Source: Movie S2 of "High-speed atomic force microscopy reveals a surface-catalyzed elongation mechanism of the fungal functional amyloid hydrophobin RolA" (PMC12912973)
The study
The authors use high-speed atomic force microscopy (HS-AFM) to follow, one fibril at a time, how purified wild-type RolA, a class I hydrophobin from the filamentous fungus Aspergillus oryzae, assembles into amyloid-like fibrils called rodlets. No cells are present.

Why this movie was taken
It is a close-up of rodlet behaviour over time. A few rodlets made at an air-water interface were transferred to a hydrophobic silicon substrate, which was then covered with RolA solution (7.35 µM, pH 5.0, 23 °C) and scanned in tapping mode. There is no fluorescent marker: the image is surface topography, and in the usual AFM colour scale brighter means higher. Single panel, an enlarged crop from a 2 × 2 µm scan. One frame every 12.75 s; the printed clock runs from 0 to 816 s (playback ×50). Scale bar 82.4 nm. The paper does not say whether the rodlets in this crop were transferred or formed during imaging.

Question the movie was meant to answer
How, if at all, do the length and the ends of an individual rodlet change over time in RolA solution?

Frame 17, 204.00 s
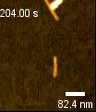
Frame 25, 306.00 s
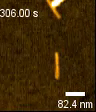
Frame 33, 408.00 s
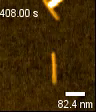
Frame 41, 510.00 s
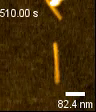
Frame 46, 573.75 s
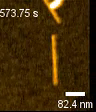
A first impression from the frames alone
The two ends of one RolA rodlet take turns: the growing end swaps twice. Frames show the far end leading until about 370 s, the end facing the old rodlets leading from about 446 to 575 s, and the far end leading again from about 676 s. Each end passes through long stalls and recovers, with no sustained shortening. Fixed polarity with one dead end does not fit. Inference: each end has its own receptive and blocked states, perhaps set by whether the last subunit has refolded into a usable template. A stall of several minutes is long compared with the bursts, and the background does not explain it.

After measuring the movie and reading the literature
Rodlet ends stop and start, swapping the lead
In the one fungal protein fibril of this movie the two ends take the lead in turn, changing twice, but the source paper plots both ends of what is almost certainly this same fibril, and ends that start and stop independently would swap this often by chance.

What could not be tested comes first: whether the two ends are independent, and what a pause is. One rodlet gives too few bursts, and only one concentration was imaged.

What is seen is clear. In the one growing rodlet of this movie (1 of 1), the lead passes from the far end, to the end facing the old rodlets, and back. Measured against the old rodlet's tip or the bright junction, the far end gains about 40 nm by 204 s and 35-39 nm between 268 and 370 s; the near end gains 74-86 nm between 446 and 574 s while the far end stands still; the far end gains 95-99 nm between 663 and 752 s. Two changes remain with any of four references. Steps under about 10 nm are within registration error, and the last burst falls in streaky frames, although its length persists afterwards.

Movie S1 shows what the crop hides: the far end runs into another rodlet at about frames 60-62. That last stop is a collision, not a state of the end.

The swap needs no special mechanism. Two independent simulated ends with the paper's mean times and step sizes give at least two changes of lead in 53% of runs; a dead end gives 0.4% and steady rates none. So a dead end does not fit this rodlet. It is not excluded in others: in S1, R7's right end barely moves for about 100 frames, and the lower ends of R3 and R4 have long quiet spells. Of three other rodlets scored, two had at least two changes of lead, only one of them clearly.

Two measurements go against plain independence. Growth at both ends overlaps in 1-2 frames where shifted data predict 6-8, and the far end's long pause has a chance of only 3-12% per dwell. The first is biased by registration error, which pushes the ends in opposite directions; and in R3 both ends grow together early on. The second matches the long tails in Fig. 2.

The paper already holds the result. Fig. 1F and 1G show both ends of what is, by place, time and shape, this rodlet, with the same order of bursts. The text proposes growing and paused states of each end. Blocked ends and stop-and-go growth are known for Abeta, amylin and prion protein. Only the remark that the lead swaps is left, and it follows from the published model. Interest is low.

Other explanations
1) Real coupling, one end growing while the other rests. For: in 1 of 1 rodlet both ends grew in the same window in 1-2 frames against 6-8 expected from circular shifts (p from 0 to 0.08 over four references); end velocities correlate at -0.43. Against: few bursts, so shifts are not independent; registration error moves the two ends in opposite senses and mimics this; R3 grows at both ends at once. About 7%. 2) Drift or scanner artefact: swaps survive 4 of 4 references. Under 3%. 3) Field-wide cause (local monomer, tip force). For: several rodlets look slow around frames 35-65, the last far-end burst (frames 54-60) falls in streaky frames, and some correlations between rodlets are positive (0.52, 0.48). Against: others are negative or near zero, and a common cause should not favour one end. About 5% as the main cause. 4) Blocking by neighbours: the far end's final stop is a collision (seen); the near end's late stall faces the old rodlet's tip, about 45 nm away at frame 46 and 15-20 nm at the end, so crowding is possible, untested, and does not explain the earlier stalls in open space. About 5% as the main cause. 5) Fixed polarity with a dead end: does not fit this rodlet. It is not excluded for others: R7's right end looks inactive for about 100 frames, possibly through contact. A modest average bias is compatible with the swaps and is what the paper reports.

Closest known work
Nearest: PMC12912973 (source, opened): almost certainly the same rodlet plotted, same two-state explanation. Left as new: only the remark that the lead swaps, which the published model already implies. PMC7352471 (review, passages opened): Abeta42 fibrils show pause and growth phases with exponential times, fast and slow ends plotted; Abeta25-35 ends have a blocked state that neither takes up nor releases peptide; amylin pauses attributed to wrongly docked peptide. Differs in protein and stronger polarity. PMC10100569 (prion protein, passages opened): stop-and-go growth, stalls attributed to wrongly bound molecules at the end, stall fraction depends on monomer concentration; most fibrils grow one way. PMC5146922 (simulation, passages opened): the two Abeta ends differ in open and closed forms, offered to explain one-way growth. PMC2951901 (opened): the searched words found only a cited title. No search result described lead swapping between ends.

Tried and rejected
Drift as the cause of the swaps (4 of 4 references give two changes). Repeated frames. Mutual exclusion of ends (circular shifts suggestive at best; R3 contradicts it). Field-wide synchrony by bright-area count in S1 (confounded by image quality and field edges) and by velocity correlations (mixed). Automatic edges failed for R6 and for R7's left end because other rodlets cross the path; R7's right end could be followed and is a counter-example to both ends being active. First S1 registration script crashed and was rewritten.

